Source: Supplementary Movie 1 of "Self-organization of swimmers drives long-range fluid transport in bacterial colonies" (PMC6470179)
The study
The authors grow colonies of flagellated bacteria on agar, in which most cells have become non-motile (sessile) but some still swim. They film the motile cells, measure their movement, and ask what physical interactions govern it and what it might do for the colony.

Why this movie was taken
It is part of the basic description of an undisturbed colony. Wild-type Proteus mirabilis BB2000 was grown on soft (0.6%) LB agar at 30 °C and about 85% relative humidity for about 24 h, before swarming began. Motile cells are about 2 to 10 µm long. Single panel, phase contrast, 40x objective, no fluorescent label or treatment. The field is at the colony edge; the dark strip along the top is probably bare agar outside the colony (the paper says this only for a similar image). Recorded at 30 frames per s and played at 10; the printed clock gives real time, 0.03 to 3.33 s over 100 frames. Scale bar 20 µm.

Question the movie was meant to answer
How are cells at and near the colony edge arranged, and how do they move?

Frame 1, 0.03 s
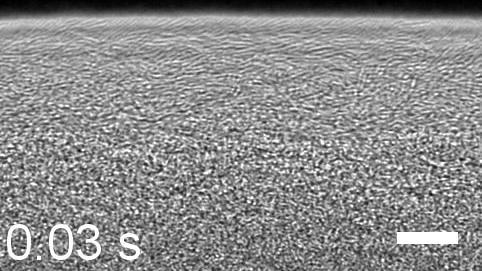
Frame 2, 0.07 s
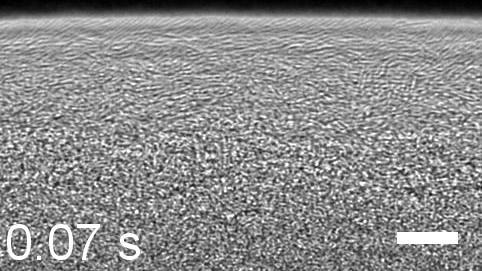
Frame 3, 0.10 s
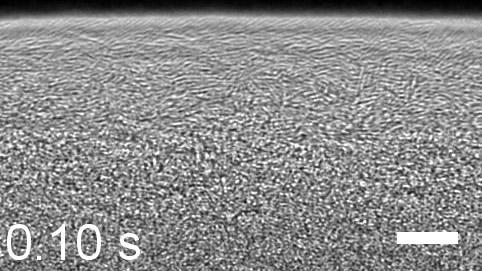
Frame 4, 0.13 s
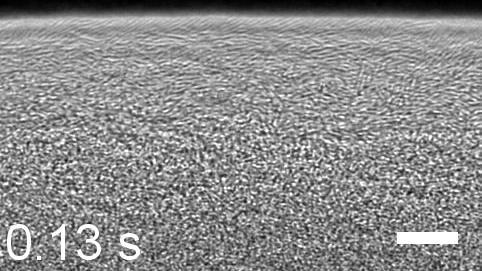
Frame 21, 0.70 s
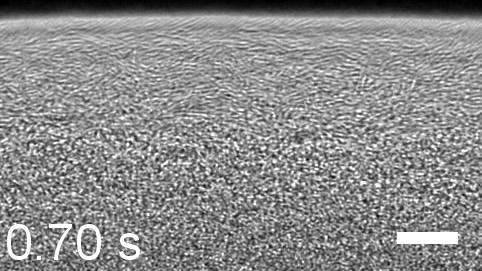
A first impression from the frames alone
A one-way, handed stream of rods runs along the edge of a colony that has not begun swarming. Rim streaks travel together clockwise as displayed at about 30 µm/s or more for the whole movie, while the margin stays put. Dense swimmers usually form short-lived swirls of both senses, so a single persistent sense needs a symmetry-breaking rule. Known surface-induced turning of flagellated cells could supply it, with alignment at the boundary amplifying it. The movie shows one arc of one colony, so a general handedness is an inference, and it also depends on the display not being mirrored.

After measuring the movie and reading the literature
One-way clockwise cell stream at colony edge
In the outermost several micrometres of this not-yet-swarming bacterial colony the cells all stream one way, clockwise as displayed, along a still edge, which is exactly the 'outer motile ring' the source paper reports and explains.

What could not be tested comes first: the cause, the whole perimeter, and whether displayed clockwise is clockwise from above. The microscope is inverted and pixels cannot settle parity. For these I rely on the source paper.

Most cells in a young Proteus mirabilis colony no longer move, but some swim. The first reader saw the outermost rods streaming one way along the edge and suspected built-in handedness. Both are the main subject of the source paper.

The stream is real. The margin stays within about a tenth of a pixel. The texture moves clockwise as displayed at 32 µm/s in the outer 1-4 µm, 26 at 4-7 and 14 at 7-10, in 99 of 99 frame pairs per band; shuffling frames removes it and the interior peaks at zero shift. Imposed shifts are recovered exactly, and two-frame lags agree in sense. Two corrections: the stream is nearer 8-10 than 6 µm wide, and the end windows run at only 17-19 µm/s.

The sense was the same in 4 of 4 dense wild-type preparations from three species, one movie each. The drop's edge lies at the bottom of the frame, where clockwise means leftward, which argues against camera bias. A smooth-swimming B. subtilis colony shows 0 of 199 clockwise pairs. One test did not help: in Movie 2, where labelled cells are sparse and the edge invisible, the outermost detected cells gave no clockwise excess.

The best explanation is the authors'. Single cells striking a diluted colony edge turn clockwise for angles up to 1.75 rad, though not beyond. Above a critical density the weak bias becomes a uniform stream. Two facts leave room for doubt: smooth swimmers rotate flagella yet form no ring, which the authors blame on jamming, and the torque model is checked on E. coli only.

Much of the reader's proposed testing is in print. The authors report clockwise rims in more than 100 colonies, the smooth-swimming mutant, and persistence from about 20 h until swarming. Figure 1b-d is tied to this movie and plots the stream against depth; Supplementary Fig. 2 does so for the other species.

What remains is minor: the paper calls the speed uniform, yet it varies about twofold along this one arc. I found no cause and would not build on it without more fields. The finding is true, already reported and already explained.

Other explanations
1. Drift, edge creep or codec artefact: against, still margin, interior at zero shift, shuffle null, recovered synthetic shifts. <0.01.
2. Aliasing of a repetitive rod pattern: against, one- and two-frame lags agree in sense (29.5 and 34.4 µm/s on a whole-pixel grid), opposite peak near zero at the rim, continuous kymograph streaks. 0.01.
3. Spontaneous, randomly handed edge current: against, 4 of 4 dense wild-type preparations share one sense and >100 colonies per the authors; for, four movies alone would agree by chance 1 time in 8. 0.03.
4. Passive flow carrying cells clockwise: against, the paper's tracers go counterclockwise in the inner ring and depend on outer-ring motility; flow within the rim itself not measured. 0.03.
5. A different handed mechanism (collective, not single-cell turning): for, smooth swimmers lack the ring although they rotate flagella, and ring onset is sharp; against, single wild-type cells already turn clockwise. 0.12.
6. Mirrored display: inverted microscope, no statement of flipping found; pixels cannot settle it. It would change the name of the sense, not its consistency. 0.05.

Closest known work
PMC6470179 (opened): the source itself; same movie, ring, sense and proposed cause. It is the only paper I opened. Left as new: nothing in the finding; only the twofold speed variation along this arc, against the paper's 'uniform, constant speed'.
Wioland et al. 2013, Lushi et al. 2014 (no PMC id, not opened; described): counter-rotating layers in small droplets, per the source without chirality bias.
PMC5822344 (not opened, abstract opening): single E. coli circle with a preferred sense at an air-liquid surface; not an edge stream.
PMC13078776 (not opened, abstract opening): chiral surface swimming of E. coli with sidewalls; artificial lanes, later.
PMC12541401 (not opened): confined E. coli droplets; handedness not mentioned in the opening.

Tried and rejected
Drift, duplicate frames, aliasing and codec effects: rejected. Counterclockwise inner stream in this movie: peak at zero shift in all pairs, not claimed. B. subtilis, deeper: 4 of 99 pairs counterclockwise at 10-15 µm, 69 of 99 at 15-25 µm with R only 0.075. Drop: 1 of 79 pairs counterclockwise at 4-7 µm; stream gone by 7-10 µm (38 of 79 counterclockwise, 20 clockwise, mean about zero). Movie 2 pair-displacement test: top 6 µm of cells, rightward excess -1, leftward 54 from 339 detections; 6-10 µm, -29 and 46; no visible edge, 5 frames/s, no positive control, so it neither confirms nor refutes. Slow ends explained by a bent margin: not supported, dy=0 after flattening; rod tilt to the edge is about 4-5° at the right end against 15-22° in most of the outer rim, so local packing may differ there. First script failed on the scale bar, rerun. Searches for an earlier handed colony rim found none. Correction to my first version: the drop movie is Movie 6, not 7.

